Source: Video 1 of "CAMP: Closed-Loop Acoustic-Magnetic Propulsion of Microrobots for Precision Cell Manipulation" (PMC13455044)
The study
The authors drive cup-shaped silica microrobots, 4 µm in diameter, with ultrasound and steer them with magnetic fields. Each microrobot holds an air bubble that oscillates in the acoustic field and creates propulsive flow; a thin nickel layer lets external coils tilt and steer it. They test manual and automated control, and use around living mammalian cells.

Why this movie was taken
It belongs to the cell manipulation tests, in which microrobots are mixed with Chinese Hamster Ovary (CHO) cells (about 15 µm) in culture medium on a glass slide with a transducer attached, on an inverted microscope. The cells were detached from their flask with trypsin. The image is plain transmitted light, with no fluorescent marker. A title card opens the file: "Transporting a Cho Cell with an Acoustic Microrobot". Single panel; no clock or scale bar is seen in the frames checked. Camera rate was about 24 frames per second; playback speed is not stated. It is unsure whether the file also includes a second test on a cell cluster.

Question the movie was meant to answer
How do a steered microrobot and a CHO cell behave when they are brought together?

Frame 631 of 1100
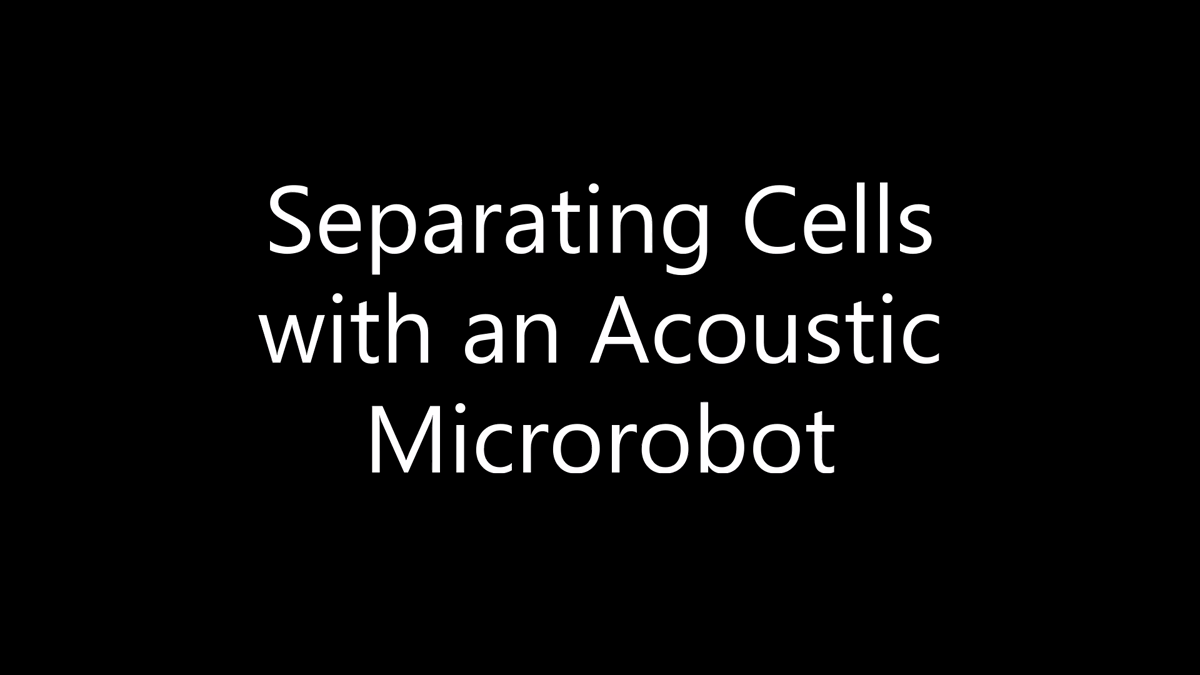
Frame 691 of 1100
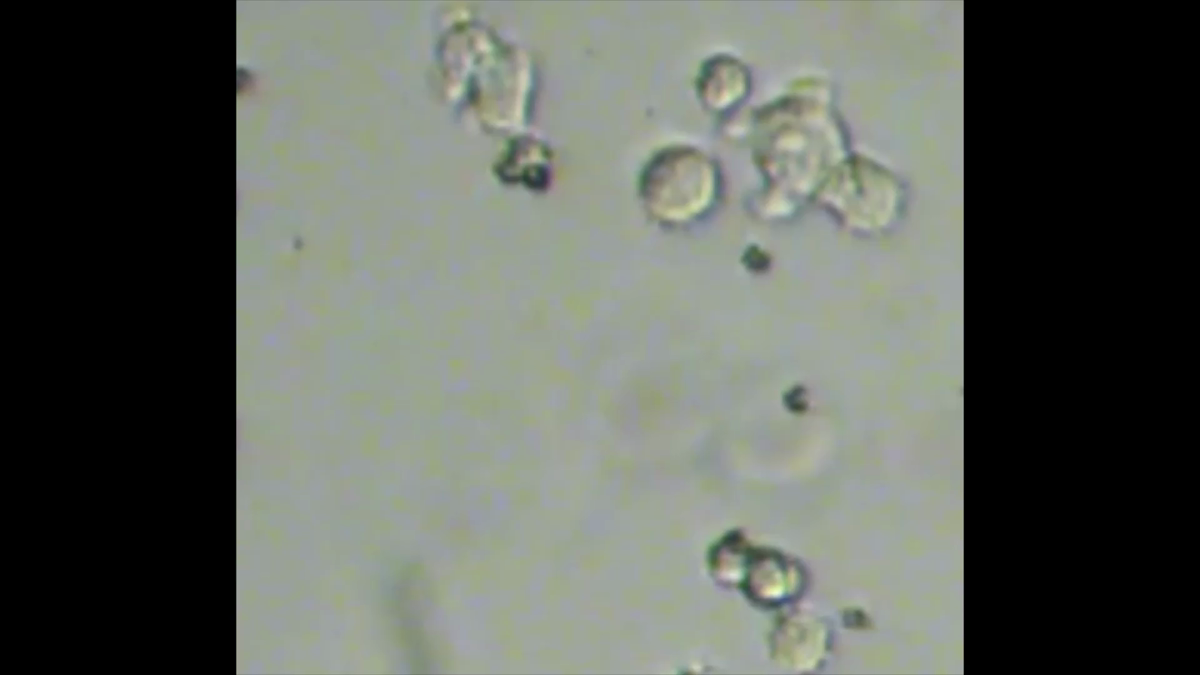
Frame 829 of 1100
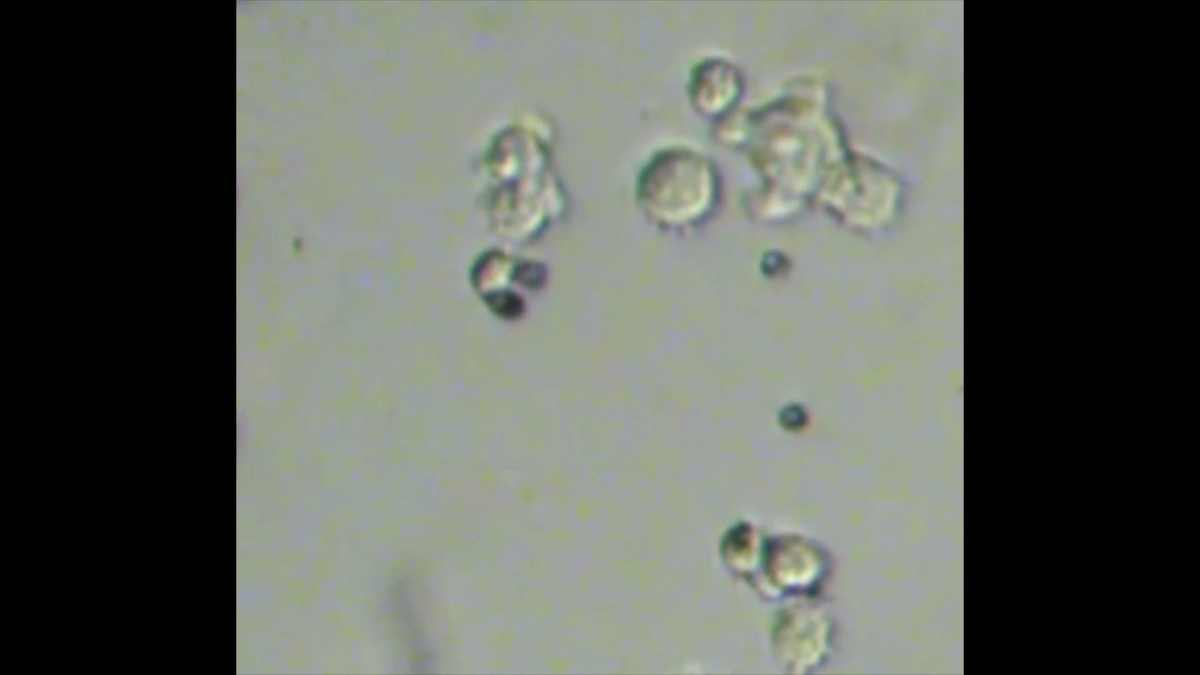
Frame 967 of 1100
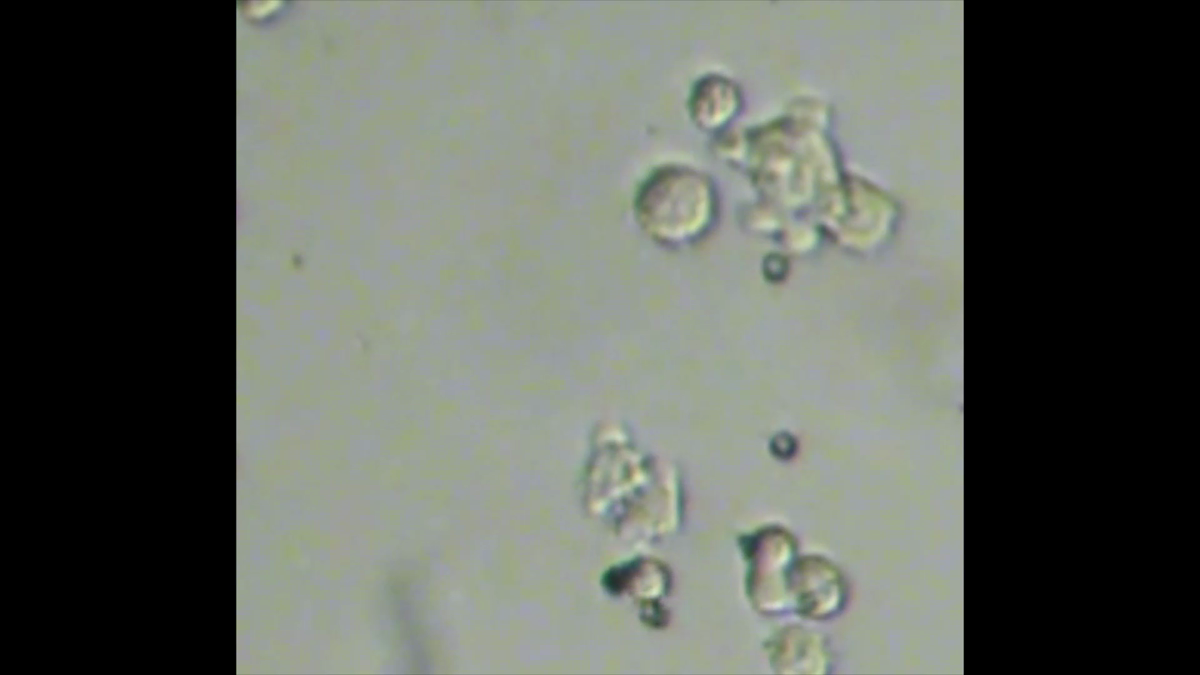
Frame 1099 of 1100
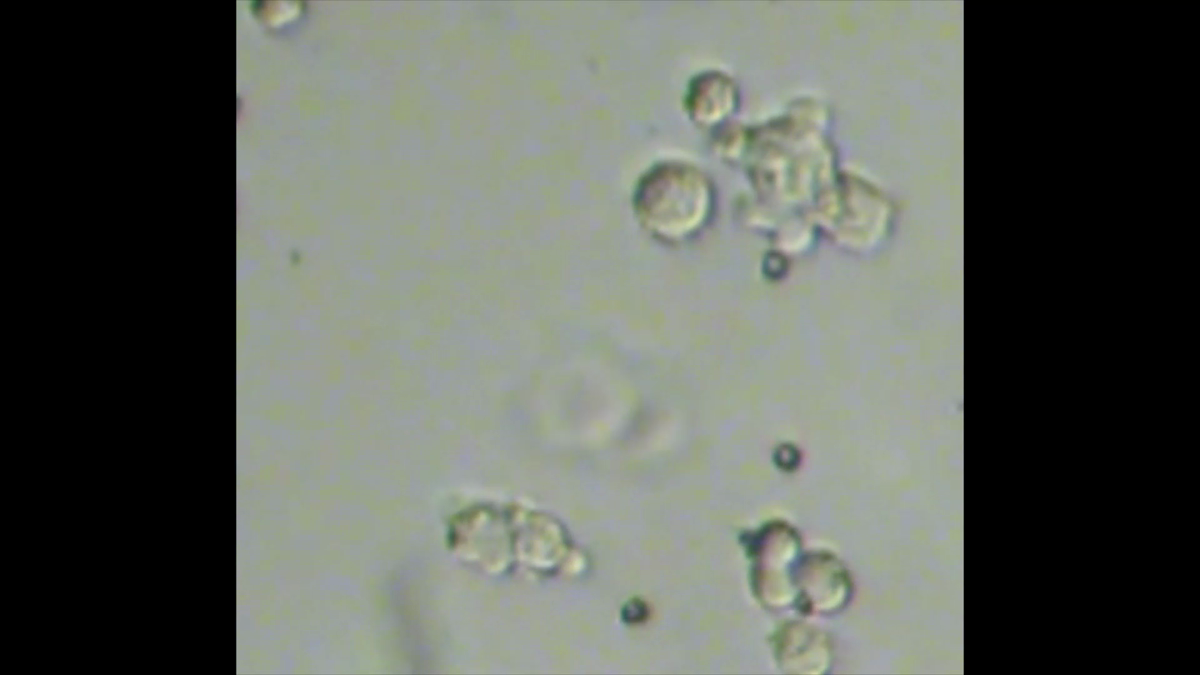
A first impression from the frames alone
A steady overhead flow may help carry the towed pair. Seen: an out-of-focus ring early in the clip (691-727) and a defocused pair of bodies near its end (1006-1099) travel in roughly the same diagonal direction at similar rates, although hundreds of frames separate them. The pair's main tow (about 820-967) runs broadly the same way, and after the carrier leaves the pair creeps toward the bottom of the field. Established: flow near a wall is slower close to the glass, so loose cells riding higher feel more of it. Inference: a steady shear flow could add to the tow and partly explain why the pair follows across a visible gap. It cannot explain everything: between 1006 and 1037 the pair moves sideways with the carrier, against the lateral part of that flow, so the robot really does act on it there.

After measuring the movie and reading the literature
Overhead currents barely help the microrobot drag cells
In one clip, blurred cells drifting above a microrobot show that the liquid was moving, but this probably gave no more than about a third of the towing speed of the one cell cluster followed, which was also dragged once straight against that current.

Three tests the claim needs cannot be run on this file: ultrasound off, tracer beads at known heights, and repeated tows. The cause of the flow is therefore untested.

In the separation clip a small CHO cell carrying microrobots drags the cluster it came from, then lets go. The first reader saw blurred cells overhead drifting the same way and suggested that a steady current helps.

The drift is real. The late blurred pair moves right and down at 165 px/s, roughly 31 µm/s. The early ring, some 10 s before, takes nearly the same course. A fixed cell moves at most 2 px/s, so the stage did not move.

A single steady current may not be the whole story. Of five blurred bodies followed, three go down-right, one mostly down, and one, a wide faint shadow, goes up-left. If more blur means greater height, the liquid turns over. That rests on one shadow whose track is jumpy and whose speed two filters disagree on.

How much did flow help? We have one cluster. When the carrier is not travelling, it moves along the overhead direction at 6-8 px/s before the tow, 23 while the carrier turns in place and 16 after release; during the tow it makes 71. Flow could thus supply about 10% to 32%. None of these estimates is free of the robot: the carrier was close by in the first two, and the last may include a fading push, since the cluster slows sharply after release. Two trackers also disagree on the sideways creep at the end, and loose robots on the glass show no common drift.

The strongest evidence is one event. In frames 1003-1023 the carrier turns back and the cluster follows at 116 px/s directly against the overhead direction. The first reader noticed only the sideways part. In that event the robot, not the current, moved the cells.

In one of five other movies opened, movie 7, a blurred body drifts faster than in-focus spheres while stuck debris stays still. The other four offered no usable tracer in the frames sampled.

The paper's text does not mention background flow, and Figure 2B shows three stills only. A review I opened describes streaming with backflow in confined liquids; evaporation or warming could also do it.

Verdict: the observation is confirmed. The interpretation is partly supported: a small contribution is plausible, a dominant one unlikely, and the liquid may not move one way. It is a caution for measuring towing, not a new phenomenon.

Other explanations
1) One-way steady shear, the first reader's model. For: 3 of 5 bodies share a direction, two of them 10 s apart; the rest drift of the cluster is roughly aligned. Against: 1 of 5 moves the opposite way. About 25% as a full account of the liquid.
2) Flow carries more than a third of the tow. For: the stall estimate (23 of 71 px/s) comes close to a third. Against: 116 px/s upstream in one event, and only 6-8.5 px/s before the tow. About 8%.
3) The cluster's rest drift is not background flow but the fading push or pull of a nearby carrier. For: sharp slowing after release; the paper says flow from the open end pushes cells away; the carrier is also next to the cluster during the stall and before the tow, so none of the three estimates is free of it. Against: similar direction in all three (about 6-13 degrees from the overhead direction). About 30%; it would make the flow's share smaller still.
4) Stage, camera or stabilisation drift. Against: fixed cell 0.3-2 px/s and bodies moving in opposite directions in one field. Under 2%.
5) The up-left shadow is a filter artefact of the moving cluster or of masking. For: jumpy track, filters disagree on velocity. Against: the cluster moved the other way, and the shadow crosses empty field near (300,200). About 12%.
6) Blurred bodies move by acoustic radiation force rather than with the liquid. Not testable without beads. About 15%.

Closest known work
NEAREST OPENED: PMC13542413 (passages), a review describing acoustic streaming as recirculation, including Eckart streaming 'including a backflow that arises due to the confined region'. Same: opposed streams in confined liquid under ultrasound. Left as new: only a rough estimate, in one clip, of how much such drift adds to one cell tow; and we cannot show that ours is acoustic.
PMC10724404 (opened, passages): bubble microrobots with tracer-mapped streaming, actuated at 70-250 kHz; argues the Eckart term is negligible there. Differs: flow made by the robot, not background drift.
PMC4438614 (opened, passages): bubble swimmers; says the 'quartz wind' matters only well above the kHz range used. Differs: no background drift against a cell tow in the passages read.
PMC11858762 and PMC7918038 (not opened, listing only): convection and vortex motion in evaporating droplets, a possible non-acoustic source.
Searches in checks listed no paper that obviously separates background drift from towing by a cup-shaped bubble robot; titles and abstracts only.

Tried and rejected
First template tracks of the early ring and lower cluster locked onto static texture and were dropped. The dark-pixel carrier track jumped to a neighbouring cluster after about frame 1001, so its carrier speeds there are not used; carrier blobs were listed and viewed instead. Regression of cluster speed on carrier speed was not done, because the carrier track also mixes rotation with travel. Loose microrobots near the glass gave 0-9 px/s in mixed directions; this does not support a uniform near-wall drift, but the paper says oscillating bubbles pull robots to the substrate, so they are poor tracers. Movie 7's blurred body: automatic track stuck, displacement read from panels. Fig. 2A's 20 µm bar makes a cell about 36 µm against the stated 15 µm, so cell size was used for scale (inference). My first version put the flow's share at about a fifth; my own stall measurement gives about a third, so the bound was widened.

